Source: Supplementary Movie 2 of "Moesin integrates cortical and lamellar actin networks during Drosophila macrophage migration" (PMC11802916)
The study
The authors film macrophages (hemocytes) moving inside living Drosophila embryos and study how the actin network is organised and moves in the flat lamella and the more rounded cell body.

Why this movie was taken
It is part of the basic description of actin flow in a single hemocyte with no Moesin mutation or added Moesin transgene, expressing LifeAct-GFP (labels actin filaments) under the hemocyte driver Sn-Gal4. Left panel, "Actin": LifeAct-GFP in inverted grey, darker means more signal. Right panel, "Divergence": a colour map computed from the actin flow, which was tracked by particle image velocimetry. Only negative divergence is highlighted, meaning places where the flow converges (sinks). No colour key is printed; warm colours presumably mean stronger negative divergence and dark blue little or none. Embryos were stage 15 unless stated otherwise. The methods give spinning disk imaging every 5 s for lamellar actin; the printed clock runs from 00:00 to 06:25 (min:s) over 78 frames, which fits. Scale bar 10 µm.

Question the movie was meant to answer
Where in the cell does the actin flow converge, and how does this pattern relate to the actin signal and change as the cell moves?

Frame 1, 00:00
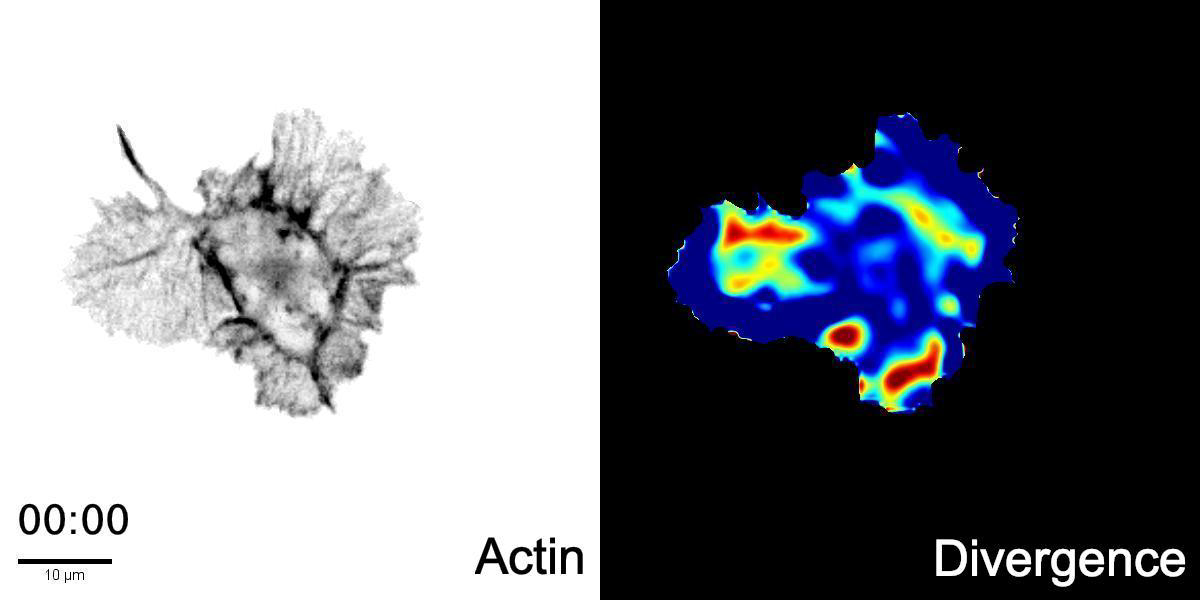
This hemocyte is an embryonic macrophage that crawls by spreading a thin actin sheet, the lamella, around a thicker, rounded cell body holding the nucleus. In such cells, actin filaments typically assemble near the leading edge and the network moves inward, driven by polymerisation and myosin II contraction. Where the flow converges, the network must compact, be disassembled or leave the imaged plane, so sinks are candidate sites of contraction and turnover. The movie asks where these sinks lie and whether they shift as the cell moves.

At the start the cell is spread in several directions, with one broad lamellar lobe, a fan of lobes on the opposite side and smaller ones below the body. Fine radial actin fibres run through the lobes, while dense LifeAct-GFP signal borders much of the cell body. A thin, actin-rich process, perhaps a filopodium or retraction fibre, extends beyond the sheet.

Convergence is strongest within the broad lobe and beneath the body, with a weaker arc inside the opposite fan. Most of the outer rim and body show little. Sinks therefore lie mainly in the inner lamella and near its border with the body, and only partly match the densest actin, so filament abundance alone does not predict convergence.

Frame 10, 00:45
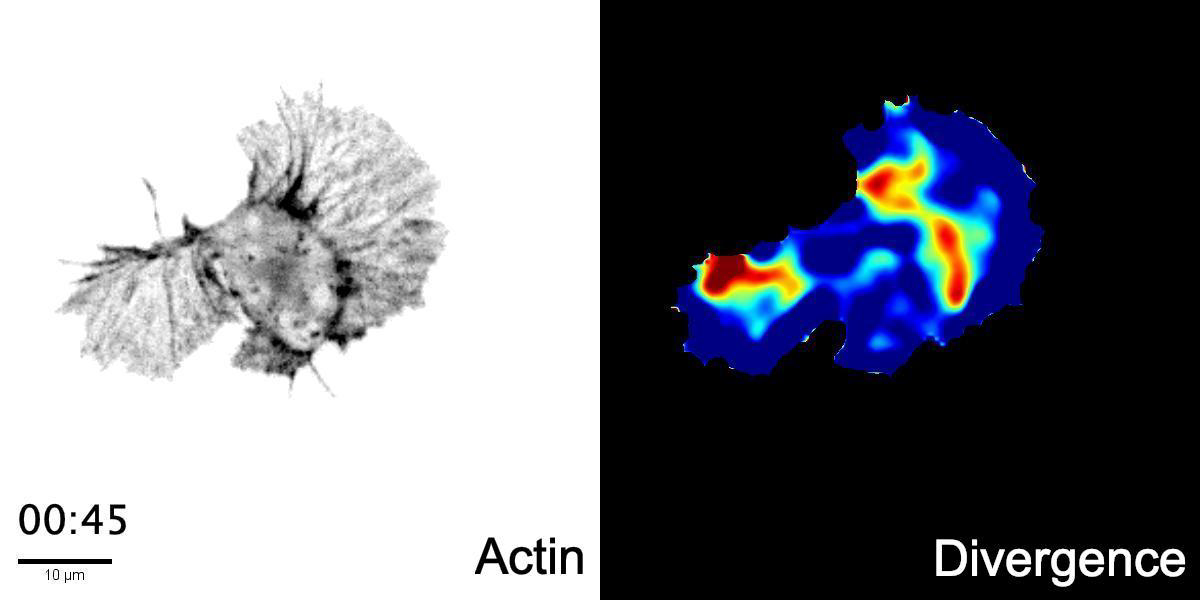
The hemocyte is consolidating its protrusions: the separate lobes of the fan fill in to form one broad, rounded lamella, while the small lobes beneath the body collapse. Those lower lobes held strong sinks that persisted as they shrank, then faded by 00:40. The sinks there probably reflected local network contraction and disassembly during withdrawal. Thin spikes remain, probably retraction fibres, and a small actin-rich lobe spreads again beside them with little convergence.

The opposite lobe is pivoting. Its upper margin withdraws and gathers into dense actin bundles where convergence intensifies, while its lower margin advances with almost none. The thin process on this side also shortens and fades.

In the growing fan, convergence strengthens into a nearly continuous band set back from the quiet rim, roughly following the border with the body. Sinks thus appear in two settings, behind an advancing lamella and at retracting edges. Myosin II pulling could explain both, but myosin is not imaged here.

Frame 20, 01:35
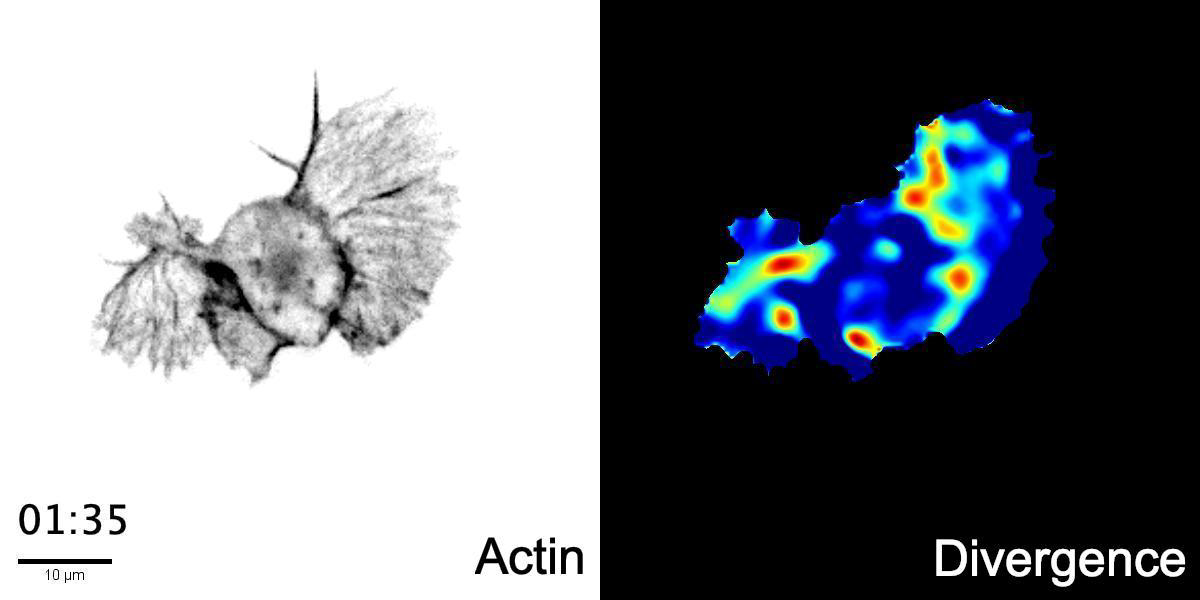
The hemocyte is shifting its spreading towards the large lamella while the opposite lobe draws its tip in by about 3 µm. The large lamella's outer edge creeps forward slightly, but its upper flank withdraws, and the actin bundles there condense into a thick, branched spike, probably retraction fibres. Convergence in this lamella peaks between about 00:55 and 01:10 as a strong inner band, then breaks into weaker patches by 01:20, although the lamella stays spread. Contraction or disassembly may therefore come in bursts, though neither is measured.

Where the shrinking lobe joins the body, a narrow gap closes by about 01:10 and a wedge of dense actin builds up along the body, from roughly 4 to 20 µm² by 01:35. Little convergence is mapped on it, so local assembly may feed it as much as inflow does.

From about 01:10 the lobe's previously withdrawing upper margin puts out a small new protrusion. The sink persists between this and the older sheet, perhaps where their inward flows meet. A late sink also appears beneath the body, while most of the body remains quiet.

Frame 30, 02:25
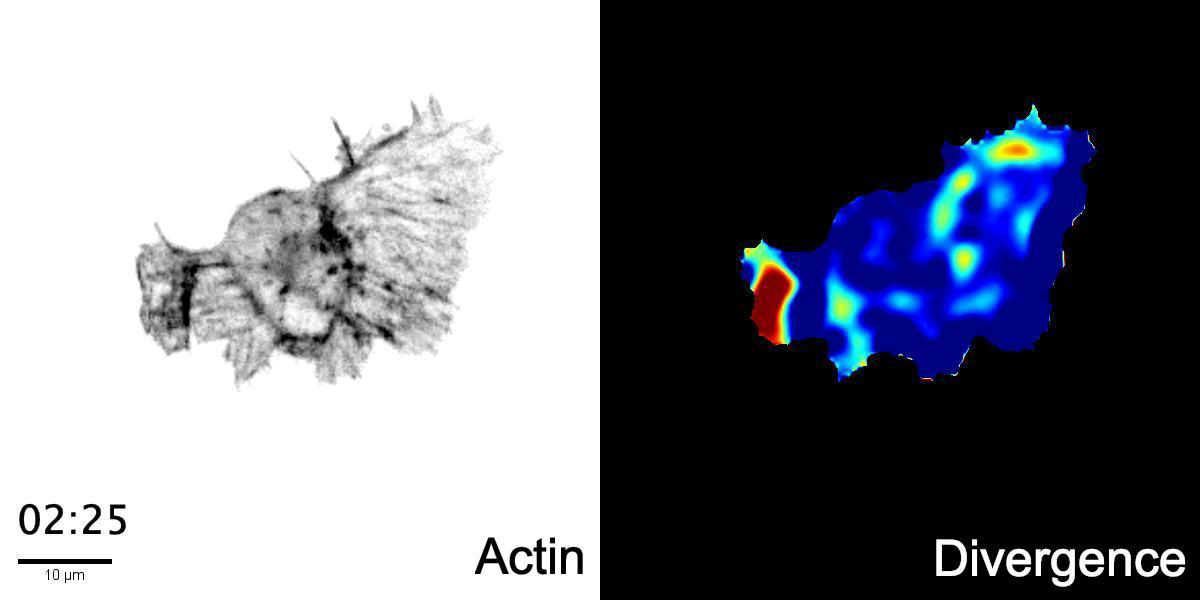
The hemocyte is becoming more polarised: its large lamella advances about 4 µm away from the body while the opposite lobe draws in by roughly 5 µm. The body itself shifts only about 1 µm, so protrusion and withdrawal are reshaping the cell ahead of any clear translocation. From about 02:10 a small new lobe also sprouts from the bare margin beneath the body, with almost no convergence.

In the shrinking lobe, the dense wedge near the body reorganises by about 02:00 into a transverse bar. Convergence begins near the lobe's upper tip, then spreads until a very strong sink fills the lobe out to its edge by 02:25, with the bar towards its inner side. Actomyosin contraction probably compacts the network there as the lobe withdraws. A quieter sheet with radial fibres links the bar to the body.

The large lamella's upper flank converges hardest around 01:45–01:50 beside the spike, which then shortens. That sink later weakens and breaks up, extending towards the tip, while the advancing front stays quiet. At the body border, dense actin becomes punctate without a matching strong sink, again separating actin density from convergence.

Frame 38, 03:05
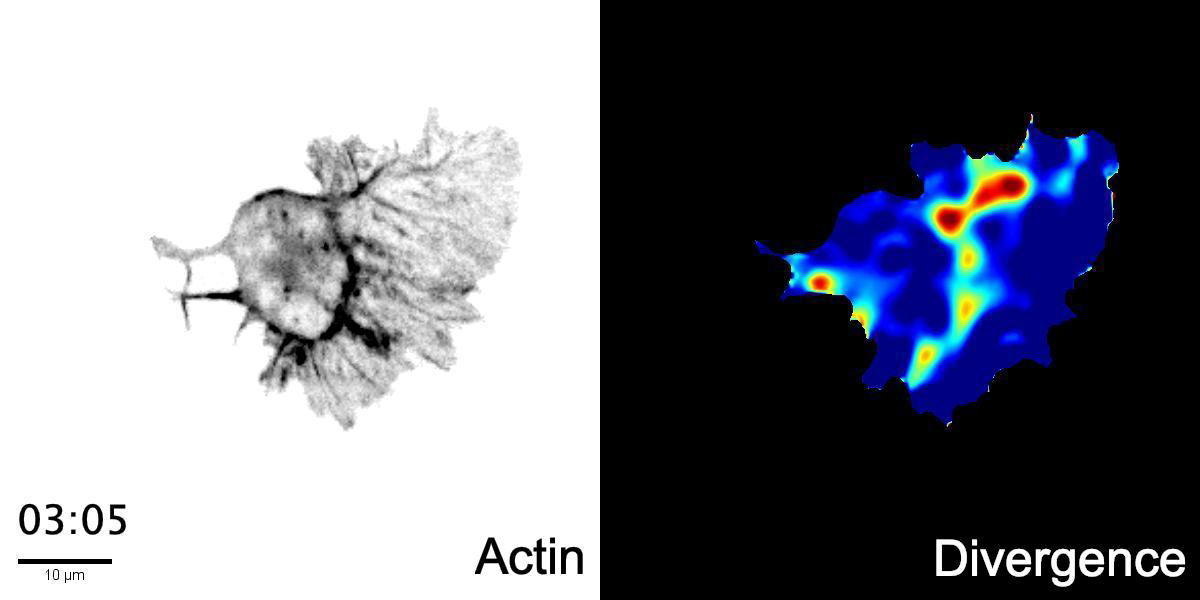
The hemocyte is losing its rear sheet while its front widens. The transverse bar collapses into dense nodes by 02:40 as the outer sink dwindles. A second sink, already growing from 02:30 in the sheet between bar and body, becomes very strong by 02:40 and persists to 03:00 while this sheet disappears, leaving thin strands whose outer ends have hardly moved. They are probably adhesion-anchored retraction fibres, with contraction and disassembly clearing the network between them. The spot still mapped there at 03:05 covers the empty gap between strands, so it reports no network.

The young lobe beneath the body pushes out about 4 µm and merges with the lower side of the large lamella, whose tip gains about 2 µm. A small lobe also fills in between the spikes on the upper flank. Convergence intensifies along the actin bundle between this lobe and the older sheet, perhaps where their inward flows meet.

Along the body border, scattered actin puncta become a nearly continuous arc as separate sinks join into a band. This band lies just on the lamellar side of the arc and misses the densest bundles, so density and convergence are neighbours rather than a match. The front stays quiet and the body has barely moved.

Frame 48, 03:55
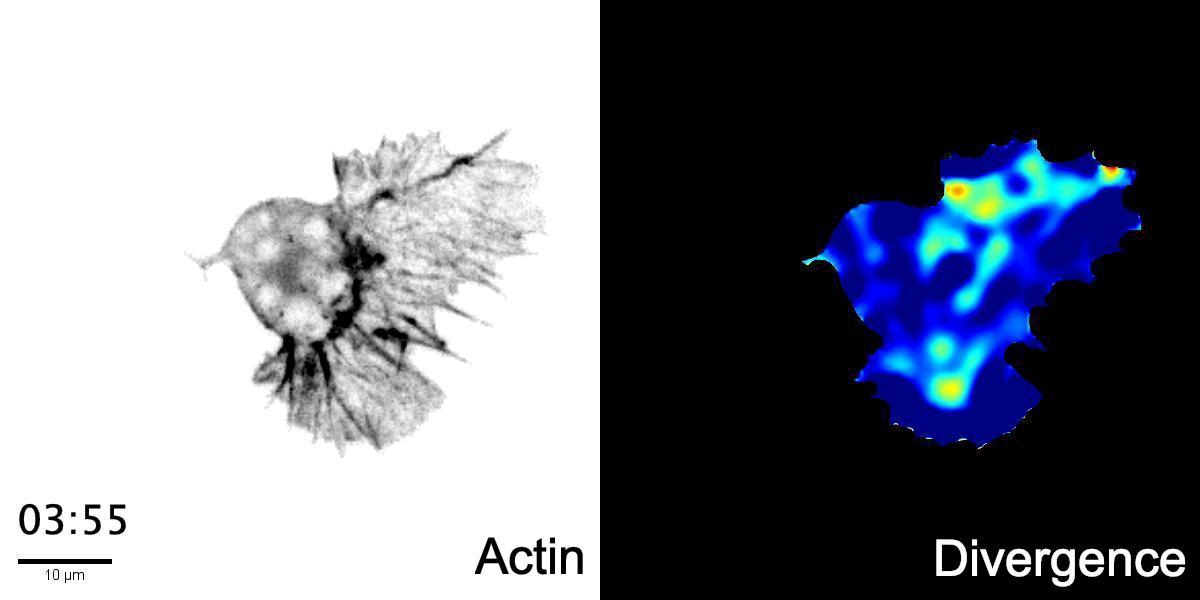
The hemocyte is finishing its rear withdrawal and dividing its front into two territories. The rear strands draw together and shorten to one thin tail. The strong sink mapped there at 03:10–03:20 covers the empty gap between the strands, so it cannot be read as compaction of a network. The body shifts by less than 1 µm, so clearing the rear has not yet carried it forward.

The main lamella's far tip gains about 2.5 µm, and the lobe beneath the body spreads about 4 µm outward and sideways behind a quiet edge. Between them the sheet draws back, leaving stiff, actin-rich spikes, probably bundled filaments still anchored to the substrate, with only weak convergence.

The small upper-flank lobe broadens beside the long bundle, while the intense sink there breaks up and becomes a wider, weaker band.

Along the body border, the actin arc fragments into puncta that gather into a dense cluster. A sink coincides with it at 03:40–03:45, then splits around it by 03:55 while the cluster remains. Converging flow may have helped build the cluster, since the accumulated actin outlasts the sink.

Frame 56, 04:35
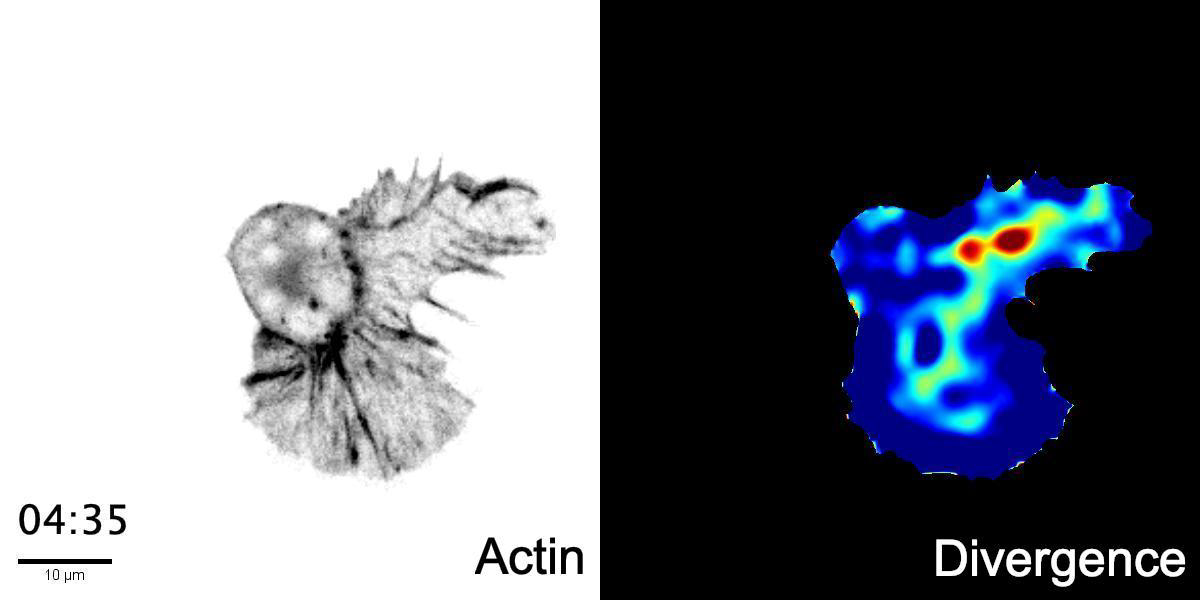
The hemocyte is shifting its spreading to the lobe beneath the body, which advances about 3 µm and widens into a smooth fan behind a quiet rim. The main lamella narrows into an arm: its upper-flank lobe withdraws by about 5 µm and the cleft below it deepens between spikes, while its tip roughly holds position.

Convergence tracks this narrowing. Strong sinks appear first in the retracting upper-flank lobe, around 04:10–04:15. By 04:25 they give way to an elongated sink along the middle of the arm, which becomes two very strong ones by 04:35, where LifeAct-GFP is still pale. The arm loses about a fifth of its area while its total LifeAct signal hardly changes, so its network is mainly being packed into less space, probably by actomyosin contraction drawing both margins inward.

The dense cluster beside the body disperses into puncta, so it was transient. Radial bundles of the lower lobe instead meet at a dense focus at its base, which sits in a quiet gap ringed by weaker sinks. These join the arm's sinks in an inner band by 04:35.

The rear tail is fully withdrawn by 04:30. The body has shifted only about 0.6 µm, too little and too soon to say whether this tether had held it back.

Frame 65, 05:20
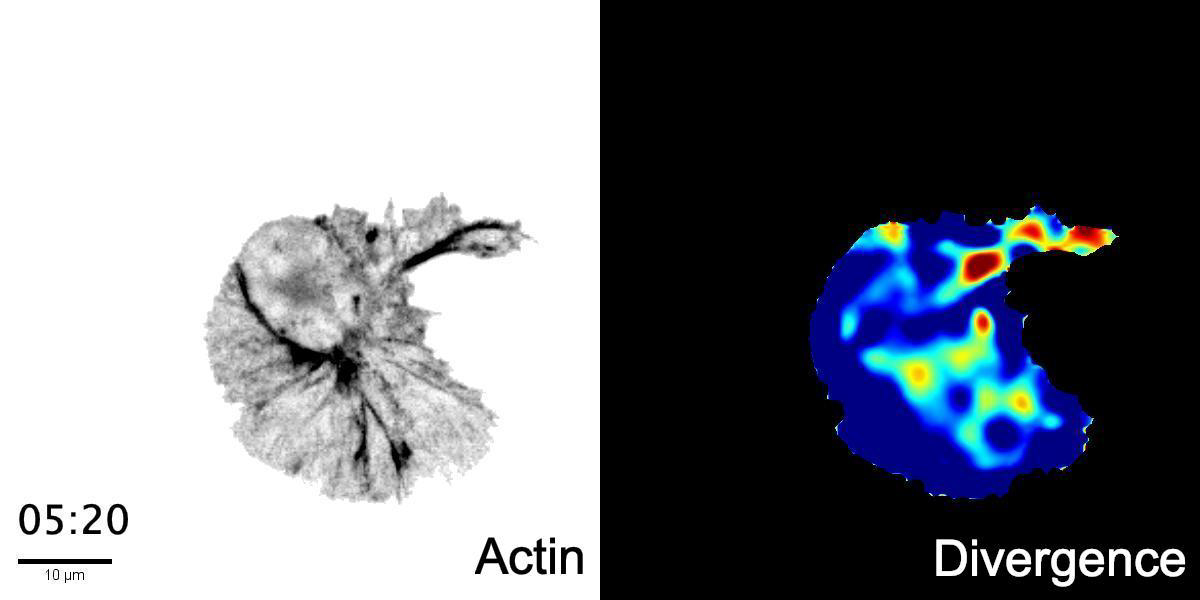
The hemocyte is now committing to the lobe beneath its body and dismantling the old lamellar arm. The lobe gains about 2–3 µm at its front and extends around the body onto the former rear side, always behind a quiet rim. The body shifts about 1.3 µm, most of it after 05:00, so translocation begins while the arm is still attached and spread.

In the arm, strong convergence reaches outward by 04:50, then splits into a chain of sinks that reaches the tip by 05:20. Two dense bundles stand along the arm's margins by 04:55 with sinks between them; they meet at the base at about 05:05 and then zip outward into one dense longitudinal bundle. Its total LifeAct signal stays nearly level to about 05:00 while its area keeps falling, so lateral contraction probably packs existing filaments together, and net loss shows only later. The spikes in the cleft disappear. The tip withdraws only about 2–3 µm, perhaps still anchored, while a small, low-convergence protrusion forms on the upper flank.

A dense actin arc lengthens along the body–lobe border from about 04:50. A moderate sink beside it merges with the lobe's inner band, which now surrounds the formerly quiet radial focus. By 05:20 this band has separated from the arm's sinks, leaving two distinct zones of convergence.

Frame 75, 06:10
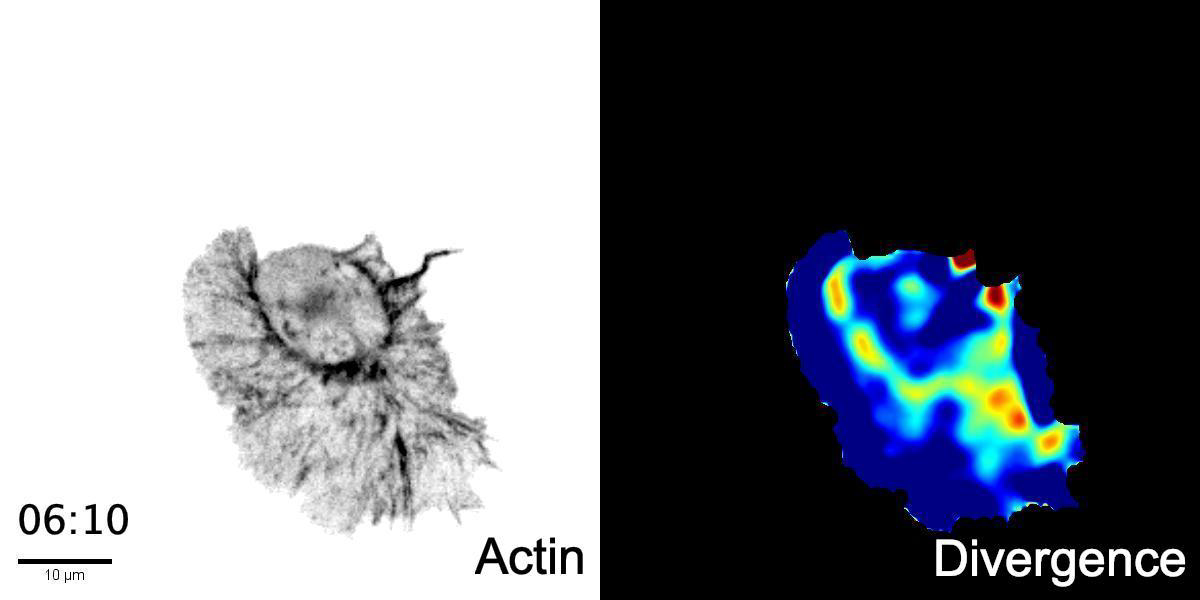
The hemocyte is now translocating: its body moves 2–3 µm into the new lamella, whose front advances by a similar amount. The body travels fastest, at about 3.5 µm/min, in the first 20 s while the arm is still attached, and slows as the arm disappears. It moves obliquely, partly towards the arm's side rather than away from it, which argues against a simple release of the arm's pull and fits better with traction from the new lamella. Its trailing margin gains more than its leading one, so the body flattens along its path. A dense actin patch builds on this trailing cortex from about 05:25, peaks near 05:45 and is gone by 06:00, perhaps local cortical contraction.

Meanwhile the arm's sheet narrows to a thin strand, probably a retraction fibre, whose tip recoils about 8 µm. From 05:55 the strand lies outside the flow map; a very strong sink persists in the small remnant of sheet beside its base and is reduced to two small spots by 06:10.

The lamella wraps further around the body on both flanks. Separate sinks join into a U-shaped band, while the dense radial focus redistributes into an actin bar along the body border. Convergence on the bar is above the cell average, consistent with inward flow from a wide front meeting there.

The leading rim stays mostly quiet, but convergence reaches the lamella's ragged side corner from 05:55, perhaps as local withdrawal begins.

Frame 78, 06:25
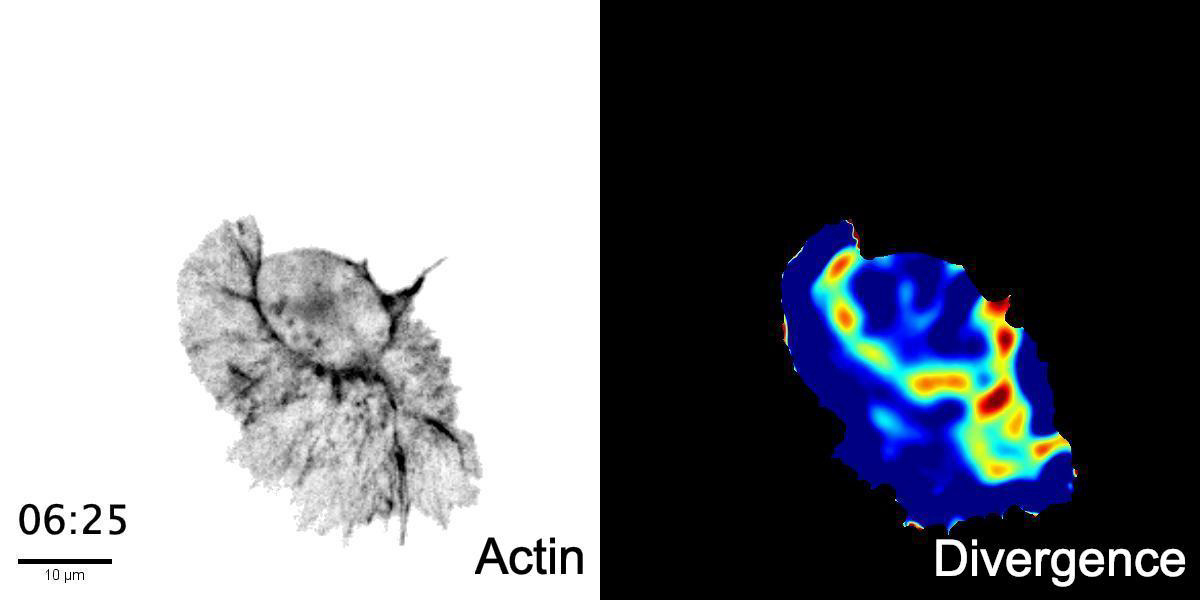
The hemocyte is consolidating a wrapped, two-flanked lamella. Its front and far flank gain only about 0.5 µm behind a mostly quiet rim, while the body barely moves, so its earlier advance has paused over these 15 s.

Convergence sharpens from a diffuse band into discrete, stronger sinks around the body. A sink strengthens over the dense actin bar at 06:15, and the strongest later develops where this bar joins a bundle running into the lamella. A second, oblique bundle condenses towards the ragged corner, which withdraws about 1 µm; its sink peaks around 06:15–06:20, then weakens. Actomyosin contraction probably gathers filaments along these lines. However, a small actin cluster in the far flank has no matching sink.

At the rear, one small spike is absorbed and its sink disappears, while the remaining strand shortens and its base thickens beside a persistent sink.

Across the movie, convergence follows the shifting lamella–body border and withdrawing regions, more consistently than it follows actin density.

